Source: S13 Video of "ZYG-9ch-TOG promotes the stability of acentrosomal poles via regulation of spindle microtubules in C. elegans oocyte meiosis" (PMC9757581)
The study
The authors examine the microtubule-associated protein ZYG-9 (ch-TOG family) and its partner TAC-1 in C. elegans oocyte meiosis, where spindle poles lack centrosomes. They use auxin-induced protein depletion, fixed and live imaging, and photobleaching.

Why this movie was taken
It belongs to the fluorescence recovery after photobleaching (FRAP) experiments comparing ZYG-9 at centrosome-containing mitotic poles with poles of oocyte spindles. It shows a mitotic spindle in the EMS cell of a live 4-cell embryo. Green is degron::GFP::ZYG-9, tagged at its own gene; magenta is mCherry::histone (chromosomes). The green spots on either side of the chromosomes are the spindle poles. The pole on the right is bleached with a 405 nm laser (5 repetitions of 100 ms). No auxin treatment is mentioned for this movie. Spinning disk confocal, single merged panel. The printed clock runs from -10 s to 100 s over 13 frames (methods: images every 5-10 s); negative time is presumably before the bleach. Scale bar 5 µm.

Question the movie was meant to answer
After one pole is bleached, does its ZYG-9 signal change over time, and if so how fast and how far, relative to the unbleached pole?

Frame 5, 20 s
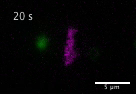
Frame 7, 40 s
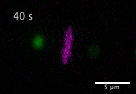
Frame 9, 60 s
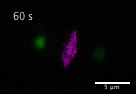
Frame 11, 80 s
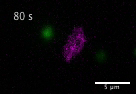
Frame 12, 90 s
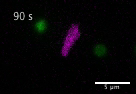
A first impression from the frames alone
ZYG-9 returns to the outer pericentriolar material before the centre, leaving a broad, flat-topped body. Frames: the pole was centre-bright before the bleach. At 20 s the returning GFP::ZYG-9 is a wide patch with a slightly dim centre. By 40 s it is about 1.7 µm wide at half maximum, against about 1.3 µm for the partner, and at 90-100 s it is still an evenly filled disc while the partner is peaked. Earlier measurements put the outer zone at about a fifth and the centre at under a tenth at 20 s, and about 40% against 20% at 40 s. Known: the scaffold protein SPD-5 adds throughout the pericentriolar material, so a client with an outside-first pattern would not simply mirror scaffold growth. Inference: ZYG-9 may exchange faster in an outer, microtubule-rich layer, be captured as it diffuses inward, or be held by a slow core pool near the centrioles. Central laser damage, display scaling or defocus could produce the same profile.

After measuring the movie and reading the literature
Bleached ZYG-9 centrosome refills rim before core
In the one worm centrosome filmed (1 of 1), bleached ZYG-9 protein came back to the rim about twice as fast as to the centre during the first minute; a change of focus may add to this, the cause is untested, and one centrosome bleached for another pole protein did not show it.

A mitotic centrosome in C. elegans is a pair of centrioles inside a micron-wide ball of protein. ZYG-9, a microtubule polymerase, is held there. The source paper bleached one pole and measured how fast ZYG-9 returns to the whole pole. The question here is where within the ball it returns.

First, the limits. This is 1 centrosome in a compressed two-dimensional movie, with no z-stack, dose series or perturbation, and no second ZYG-9 centrosome to test.

The observation holds in that centrosome. Before the bleach the pole is a peaked spot; the bleach removes it, rim included. At 20-30 s the returning signal has a dim centre, 22 ± 6% of mean signal below its surround, while the partner is strongly peaked; taken singly, only the 30 s frame is clear. The outer zone has then regained 18% and 32%, the core 8% and 14%. Corrected for the partner's own drift, the outer lead is 1.5-2.0 in 5 of 5 frames at 20-60 s, and is clear in only 1 of 4 later frames. Scaling the pre-bleach pole down with matched noise, or blurring it, does not reproduce it.

The control is also a single centrosome. ASPM-1, bleached with the same stated pulses, returns evenly or slightly centre-first (0 of 1). That argues against a generic laser or projection effect, but laser power may have differed.

Focus is the main weakness. At 80 s the pole becomes small and peaked as the chromosome plate looks tilted. Unbleached poles drift too, up to 1.23 for ZYG-9 and 1.57 for ASPM-1. A filled ball cut at different heights can mimic 1.1-1.5, or about 2 with a large shift, but never a dim centre. I trust the early lead and treat the late flat top as unproven.

The cause is untested. The simplest reading is twofold faster exchange in the outer material, or a slow core pool. Inward diffusion fits the zones slightly better; the near-linear whole-pole recovery leans against it. ZYG-9 does not enter from the spindle side.

Fig 7 and S5 Fig plot only whole poles; the 100 s zoom shows the wider disc without comment. The nearest known result is fly D-PLP, whose recovery is wider than its resting profile because of a slow centriole pool. Fly TACC recovers evenly, and worm SPD-5 is added throughout. What is left as new is the pattern for ZYG-9: a lead to test on the authors' twelve raw recordings.

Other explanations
1. Inward capture or hindered diffusion from the edge, ~17%. For: ring then filling; fit 0.048, as good as or better than two rates. Against: near-linear recovery.
2. Focal-plane change, ~15% as whole cause and a likely contributor. For: at 80 s the profile changes with focus; the pre-bleach centre was ~0.7 of its partner's; unbleached poles drift without any bleach (ZYG-9 partner 0.95-1.23, ASPM-1 partner 1.00-1.57); filled balls reach 1.1-1.5 for 0.6-0.8 µm and ~2 for about 1.2 µm with a sharp edge. Against: no filled ball gives a dip; the lead survives partner correction.
3. Central laser damage or dark GFP returning sooner where the beam was weaker, ~13%. For: bleach centred on the pole, radius grew to 0.95 µm, no dose series. Against: 1 ASPM-1 centrosome lacks it, though power ranged 5.5-11 mW, its pole is larger, and it is a different protein.
4. Net growth at the rim, ~5%. Against: partner keeps its width; SPD-5 adds throughout.
5. Noise, compression or display scaling, <3%: scaled nulls do not reach it; a dark offset would remove the dim rim first (inference).

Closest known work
Nearest: PMC4175739 (opened, passages), Drosophila radial FRAP profiles. Most PCM proteins recover evenly, Spd-2 and Cnn from the centre outward, and D-PLP gives normalised recovery profiles WIDER than before the bleach, explained by a slow centriole and a fast PCM fraction. Same: wider-than-resting recovery. Left as new: ZYG-9, in worm, with an early dim centre; ZYG-9's fly homologue is not among its nine proteins.
PMC4533240 (opened), C. elegans: SPD-5 adds isotropically, no internal flux; γ-tubulin exchanges little; no mention of ZYG-9.
PMC6684319 (opened), C. elegans 4-cell embryo: inner and outer PCM spheres, ZYG-9 intermediate (FWHM 1.57 µm); no radial turnover in the passages read.
PMC11804907 (opened), Drosophila: TACC, relative of ZYG-9's partner TAC-1, recovers quickly and EVENLY in colchicine-treated embryos, which does not match the present pattern.
PMC12677620 (opened): SPD-5 FRAP only. PMC10921949 (opened): no match for ZYG-9, TAC-1 or photobleach. PMC4533225: abstract only. The earlier ZYG-9 FRAP study (reference 34 of the paper) could not be identified or read, so a radial result there is not excluded.

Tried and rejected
Noise-only and blur-only nulls: do not exceed ~1.3 or give a dip. Centre chosen to minimise the effect: lead survives. Entry from the spindle side: none for ZYG-9. Incomplete bleaching at the rim: not seen. Single-frame dips with doubled errors: only 30 s is clear alone. Focus shift with a Gaussian ball is uninformative because that model is separable; redone with filled balls. In a check the partner tracker locked onto the scale bar, so its partner rows and its near/far values are not used; S16 was remeasured in a check.

